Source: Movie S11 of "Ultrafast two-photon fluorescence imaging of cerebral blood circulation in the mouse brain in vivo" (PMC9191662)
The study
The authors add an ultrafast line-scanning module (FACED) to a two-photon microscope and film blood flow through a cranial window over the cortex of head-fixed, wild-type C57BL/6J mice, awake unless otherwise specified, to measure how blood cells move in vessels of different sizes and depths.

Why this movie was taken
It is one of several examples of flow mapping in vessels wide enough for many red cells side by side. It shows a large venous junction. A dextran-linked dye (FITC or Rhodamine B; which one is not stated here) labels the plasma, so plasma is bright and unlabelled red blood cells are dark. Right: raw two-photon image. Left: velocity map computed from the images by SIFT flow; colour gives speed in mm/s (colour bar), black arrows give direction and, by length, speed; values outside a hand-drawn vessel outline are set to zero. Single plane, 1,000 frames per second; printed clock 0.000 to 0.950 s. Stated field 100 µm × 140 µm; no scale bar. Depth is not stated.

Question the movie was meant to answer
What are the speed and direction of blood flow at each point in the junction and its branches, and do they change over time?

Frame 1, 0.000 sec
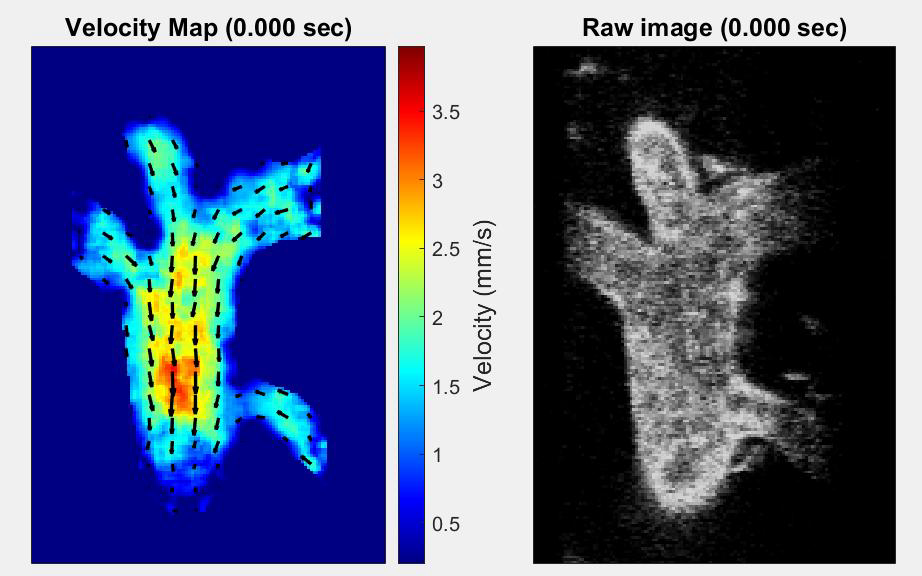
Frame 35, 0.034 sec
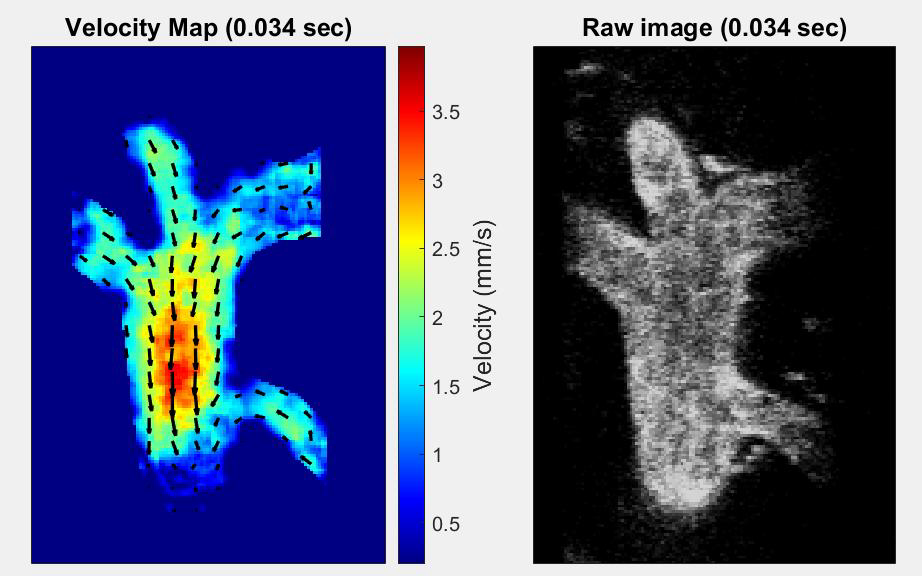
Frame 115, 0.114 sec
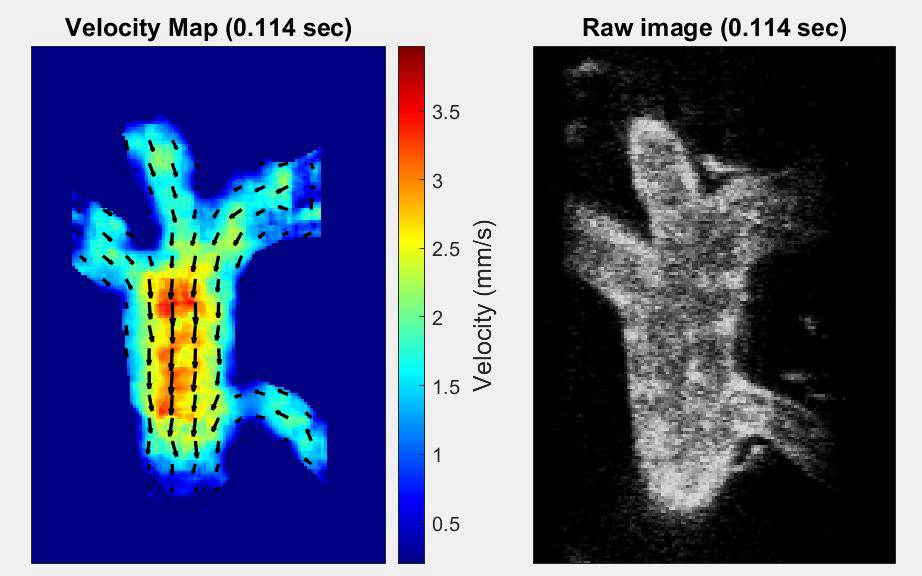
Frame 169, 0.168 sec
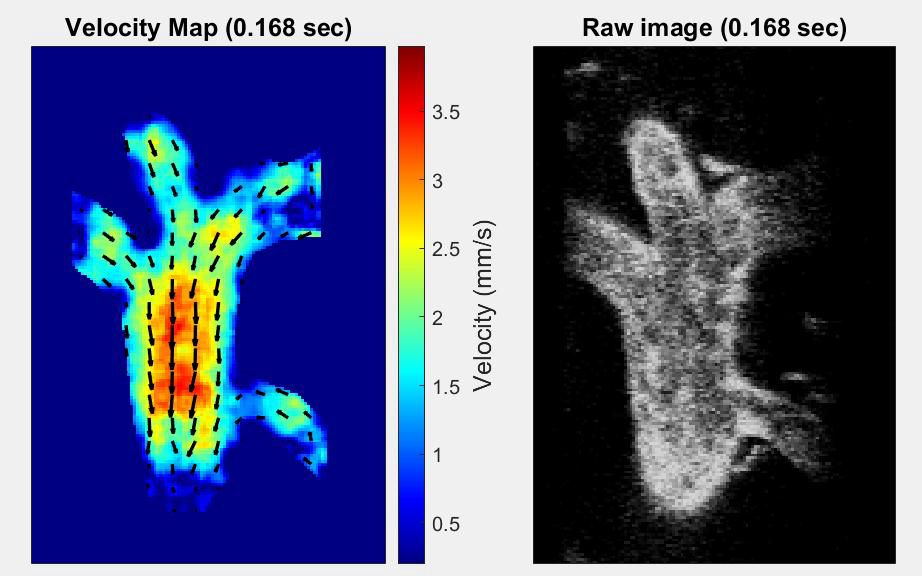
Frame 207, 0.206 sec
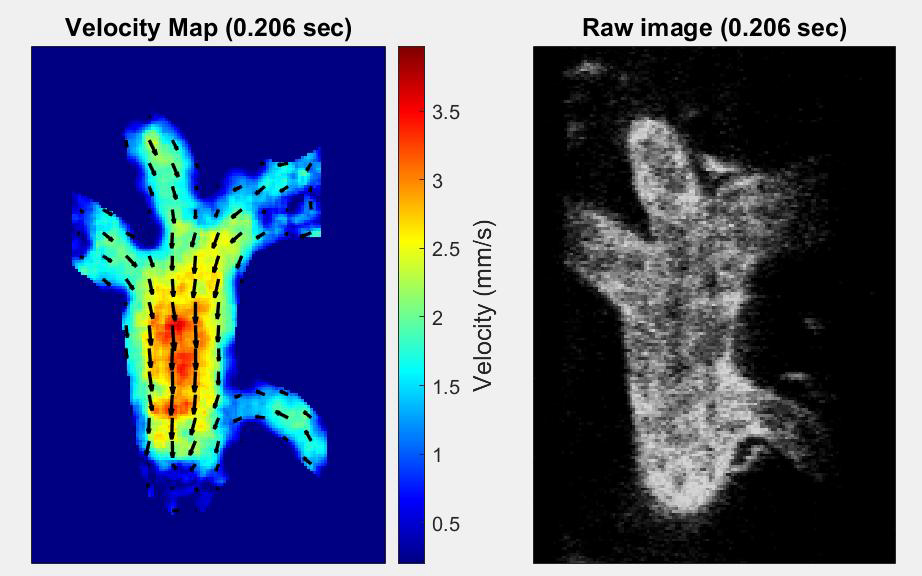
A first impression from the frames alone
A weak pulse of about 8.5 Hz reaches a venous junction and is shared by converging feeders. The notes place trunk highs near 0.18, 0.29, 0.41, 0.52, 0.63, 0.75 and 0.88 s, with lows between them. Each swing is only about 4-5% either side of the mean. The slow start at time zero, the high near 0.05 s and the ease by 0.11 s extend the same spacing backwards. Feeders pointing in different directions mostly speed up together while the outline stays fixed, which favours a changing pressure difference over tissue motion. Venous pulsatility is expected to be strongly damped. The cardiac origin is inferred: the pulse could pass through the capillaries or come from intracranial or downstream venous pressure.

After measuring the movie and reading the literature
Heartbeat-rate pulse shared by joining brain veins
In one small venous junction on a mouse brain, blood in the trunk and in three of its four feeding branches speeds up and slows down together about 8.6 times a second, by roughly 4-7%, a rate that fits the heartbeat although the heart was not recorded.

The heart was not recorded, no arteriole shares the field, and only about eight beats exist, so cause and route are untested. What is seen is a small, regular pulse in blood speed, in 5 of 7 regions of this one venous junction.

The published velocity map shows it only faintly: the trunk average fits 8.6 Hz at 3%, a quarter of its variance, and neighbouring map regions agree poorly. I measured speed again from the raw panel by correlating frames 2 ms apart. Both main trunk segments and the upper, left and lower-right feeders then share a line at 8.6-8.7 Hz, 4-7% either side of the mean, carrying 39-64% of variance after drift is removed (uncorrected p from <0.0001 to 0.009). All eight raw trunk highs match the reader's list within 10 ms. The dim upper-right feeder (p=0.17) and the trunk tail do not show it reliably.

The five regions pulse together, within 10 degrees or about 3 ms, although the feeders point in different directions; narrower trunk strips spread over about 30 degrees. Tissue movement is too small: the outline does move at 8.5 Hz, but by 0.014 um, where about 2 um would be needed, and rigid motion would put opposed branches out of phase. Small cross-flow components at the same rate, and one weak residue after shuffling, remain. A microscope timing fault is unlikely because rate and size change between movies.

The same method finds a strong 9.3 Hz pulse in the arteriole of S7, and weaker lines at 9.9 and 11.7 Hz in the venous junctions of S8 and S9. Slow junction S10 has no dominant line, so the pulse is in 3 of 4 venous junctions including this one.

The rate fits awake mice (8.1-10.6 Hz), so the heart is the likely source, by inference. Passage through capillaries, intracranial pressure and downstream venous pressure cannot be separated: pressure crosses 140 um too quickly.

The phenomenon is known. The source paper says venule flow follows the cardiac cycle and plots an awake venule spectrum; human cortical veins pulsate too. Left as new are this junction's trace and the shared phase of feeders and trunk.

A side question stays open. The paper reads low correlation across an output venule as disturbance by converging flow. Estimator noise may contribute, but my measurements are mixed: raw correlation is also lower in the output (0.39) than in the input (0.72), and averaged map regions give 0.52 there. The deposited full-rate data could settle it.

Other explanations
Chance or smoothing noise (<1% for the raw signal overall): the map alone is weak, but raw velocimetry gives uncorrected p from <0.0001 to 0.009 in five regions at one frequency and phase.
Tissue motion or registration residue (about 1%): for it, outline x-shift and cross-flow speed do carry small 8.5 Hz components; against it, the shift is 0.014 um against about 2 um needed, and rigid motion would put opposed feeders in antiphase.
Frame-timing or scan-gain jitter, scaling all speeds together (about 3%): against it, swings differ between vessels (4-7%), frequency differs between movies (8.6, 9.3, 9.9, 11.7 Hz), and size runs from no clear line in S10 to 28% in S7. Not tested directly.
Respiration or vasomotion (about 2%): far slower than 8.6 Hz (established knowledge).
Local pulsing of vein diameter as the source (about 4%): width shows 0.04 um of 33 um at 8.65 Hz with no peak there; change in depth is untested.

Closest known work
Nearest: PMC9191662 (source, opened): heart-rate pulsation in awake mouse cortical venules, same laboratory. Left as new: the S11 trace and the shared phase of feeders and trunk.
PMC12822393 (opened, passages): awake C57BL/6 mice, flow pulsatility 12-18% including veins, heart rate 8.1-10.6 Hz; vessel-level flow index, no feeder-to-trunk phase in the passages read.
PMC7214844 (opened, passages): human 7T MRI, 116 of 146 cortical veins pulsatile, 59 ms delay from the sagittal sinus; authors favour transmission through tissue; far coarser scale.
PMC3272598 (Rashid 2012, rat capillary pulsatility): could not be opened, a lead only.

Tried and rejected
Map-only analysis: too weak and regionally inconsistent. Upper-right feeder: four alternative placements gave 8.3-11.9 Hz, not claimed. Trunk tail: map shows 0.38 mm/s while raw correlation gives about 1.9-2.2 mm/s; no reliable pulse; the first tail trace had outliers. Map dip in the lower trunk near 0.43 s is absent in raw velocimetry. Tissue motion, brightness and width rejected as sources on size or frequency. Lag as a test of route rejected as too small to discriminate. The motion estimator under-reads large shifts (1.05 for 2.0 um), not enough to matter. First crop of S9 was wrong and was corrected before measurement.

